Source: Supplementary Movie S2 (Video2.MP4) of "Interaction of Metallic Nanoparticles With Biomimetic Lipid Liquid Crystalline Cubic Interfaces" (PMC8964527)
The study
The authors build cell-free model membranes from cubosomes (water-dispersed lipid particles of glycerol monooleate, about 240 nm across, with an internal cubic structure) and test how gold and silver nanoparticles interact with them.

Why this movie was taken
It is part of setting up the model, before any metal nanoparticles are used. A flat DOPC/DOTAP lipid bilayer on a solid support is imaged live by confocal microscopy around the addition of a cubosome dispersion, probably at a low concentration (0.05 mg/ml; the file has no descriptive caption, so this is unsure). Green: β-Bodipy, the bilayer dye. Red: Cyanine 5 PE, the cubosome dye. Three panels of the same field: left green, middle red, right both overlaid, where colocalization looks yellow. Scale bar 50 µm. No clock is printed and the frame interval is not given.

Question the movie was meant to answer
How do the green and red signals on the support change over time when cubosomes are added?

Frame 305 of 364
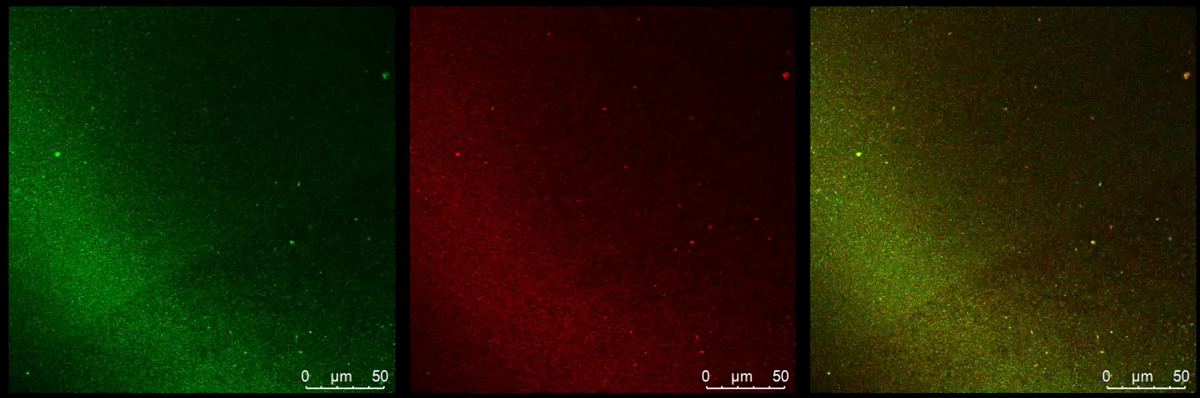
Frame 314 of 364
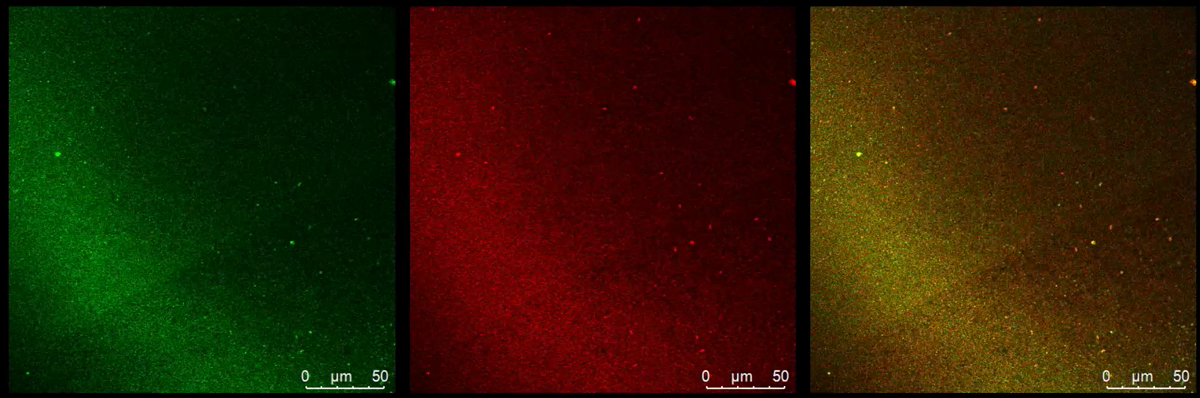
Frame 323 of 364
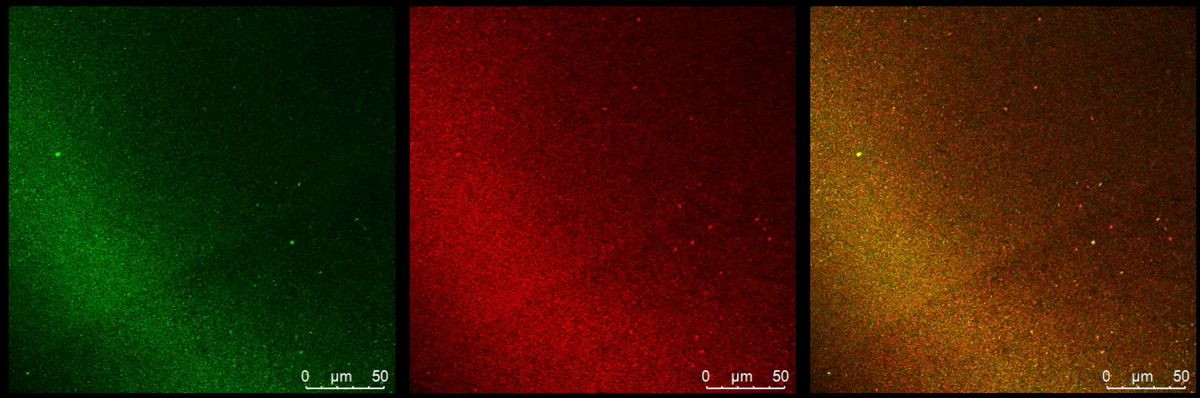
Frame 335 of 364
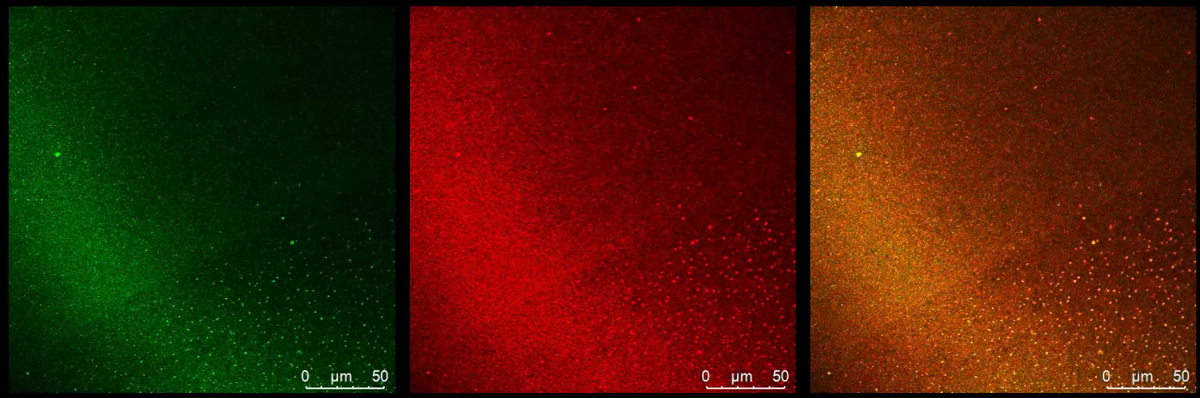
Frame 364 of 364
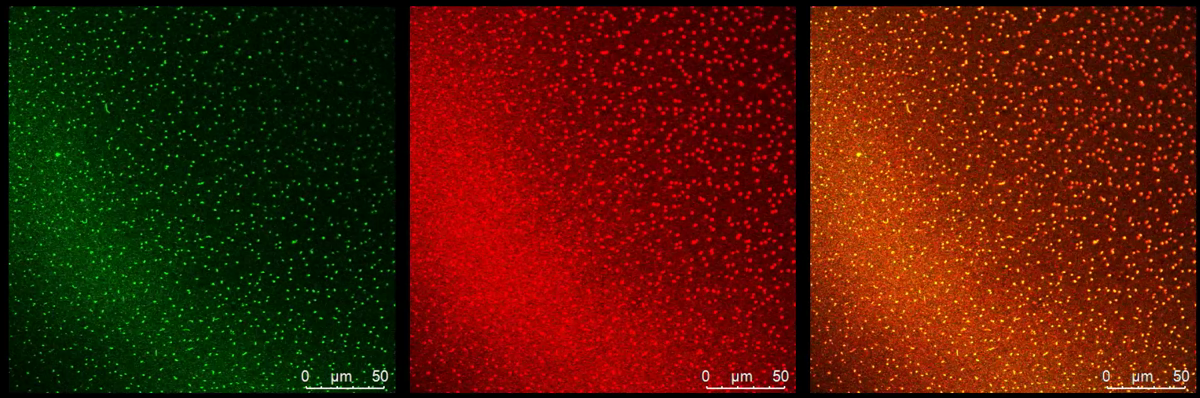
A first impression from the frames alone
A pre-existing step divides early-converting from late-converting membrane although both carry similar loading. Seen: the step is visible long before any Cyanine 5. One side becomes spotted by about 331-335 while the other stays smooth, then follows at about 340-352. The notes find the display dye ratio already similar on both sides at that time. Inference: if loading were the only control, both sides should convert together. Local support contact, trapped water, lipid mobility, an extra layer or defect density may set the threshold, so the support could program where the membrane reorganizes. Tilted focus could hide early spots but would not readily produce a boundary along the step.

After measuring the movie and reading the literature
Spots form earlier beyond a membrane step
In one movie, when lipid particles were added to a flat artificial membrane, the membrane on one side of a faint line that was already there became spotted about eleven frames before the other side, and over the right-hand two thirds of that line the two sides had taken up the particles' dye at almost the same time.

A supported bilayer takes up red lipid dye from cubosomes and then breaks into red-and-green spots. A faint straight line already crosses the green membrane in the first 30 frames; below it the membrane is 7-22% dimmer. The first reader said the lower side spots first although both sides carry similar dye. The timing holds everywhere tested; the similar loading holds over part of the line.

Two limits come first. The movie has one step in one field, and nothing in it can show what the step is. And in the left 3 of 8 segments, in or near the bright arc, the lower side also loads 6-12 frames earlier, enough to account for its lead there.

The lower side spots first in 8 of 8 segments, by 7.4-11.1 frames at 30-100 pixels from the line. Far from it, 6 of 244 upper spots appeared before frame 340 and 13 of 144 lower spots after it. At frame 335 densities were 69.5 and 3.1 per 10,000 pixels; by frame 350 they were almost equal.

In the 5 segments on the right, red/green reaches 2.0 only 1-2 frames earlier on the lower side, and in the pooled data the late side passes the early side's ratio while nearly unspotted. Dye load alone therefore does not set the time of spotting there. Closer in, at 10-40 pixels, the lower side is ahead in red/green in 8 of 8 segments, by 2-11 frames.

Sensitivity is an unlikely cause: spots matched for starting brightness differ by 7.6-9.6 frames in 5 of 5 bins, and 125 of 140 transplanted early spots were detected on the late side. Without a z-stack, defocus is not excluded.

The boundary is graded over about 50 um and, fitted freely, lies 11-14 degrees off the line, so it follows the step only roughly. Video1, with no step, has its own front, although there the early corner was more loaded. A delivery front decoupled from the film's dye is the main rival; Figure 4B shows red entering from one side.

I conclude that a pre-existing membrane or support difference is the single likeliest reason, at about even odds. That the support "programs" conversion, and any role for trapped water, mobility or an extra layer, is untested. The paper's text, Figures 3, 4, 6 and 7 and supplement do not report the line or the delay. Composition-dependent cubosome fusion (PMC6776645) is the nearest result; what is new is one example of a step-associated delay. FRAP and AFM across such a line, and scratched supports, would decide it.

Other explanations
1. Delivery front of particles or lipid that happens to run near the step (about 30%). For: 3 of 8 segments load earlier below by 6-12 frames; the free-fit boundary is not parallel to the step; Video1 has a front without a step; Fig. 4B shows red entering from one side at 60 s. Against: 5 of 8 segments load within 1-2 frames (red/green 2.0) while onset differs by 7.4-11.1 frames; two plateaus are unlike a constant-speed front; in Video1 the early corner was also more loaded (red/initial green 0.38 vs 0.25 at frame 90). Not excluded: landing may be decoupled from film dye.
2. Dye load alone, with a small excess on the early side (about 10%). For: lower side ahead at 10-40 px in 8 of 8 segments by red/green and in the left 3 at 30-100 px. Against: the other 5 segments, and the late side passes the early side's load unspotted.
3. Tilted focus or detection limit (about 10%). For: the bright arc recurs in other fields (Fig. 3B and Fig. 7), so it is probably optical; no z-stack. Against: brightness-matched spots still differ in 5 of 5 bins by 7.6-9.6 frames; 125 of 140 lower spots transplanted to the upper side were detected vs 2 already there. That transplant keeps relative contrast and does not simulate defocus.
4. Prior bleaching or dye loss: green had fallen to 0.614 below vs 0.666 above by frames 231-260. Small; it may instead reflect the membrane difference.

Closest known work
Nearest opened: PMC6776645 (passages read), single cubosomes fusing with supported bilayers under TIRF. Same: interaction depends on place; fusion is slower in DOPS-rich domains, landing is selective for them in PBS, and release is asymmetric at domain edges; it also summarises work where bilayer coverage and defects change monoolein cubosome uptake. Differs: the places are lipid-composition domains; no collective spotting or onset delay across a pre-existing step. What is left as new: one example of such a delay, with near-equal dye uptake in 5 of 8 segments.
PMC5449048 (passages read): review of support steps and roughness changing diffusion and domain formation. Same: support affects membrane behaviour. Differs: no cubosomes or spotting.
PMC12735085 (abstract only): peptide attacks bilayer patch boundaries; an edge effect, different agent.
PMC9148023 (abstract only): antimicrobial lipids remodel tethered bilayers; no spatial threshold in what was read.

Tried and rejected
Pooled loading comparison as proof of equal loading along the whole step: rejected after the segment test, which holds in only 5 of 8. Texture onset maps: right direction but unreliable in the bright arc, replaced by per-spot timing. Local-noise z-score counting: lost sensitivity once spots were dense, replaced by relative contrast. Sharp jump at the step: worse than a graded ramp. Exact alignment with the step: not supported by the free-angle fit. Video1 as replicate: no step. Frame differences vary from 2.4 to 11.7, possibly from video compression or frame repeats, not resolved; they act on the whole frame and so would not create a one-sided onset.

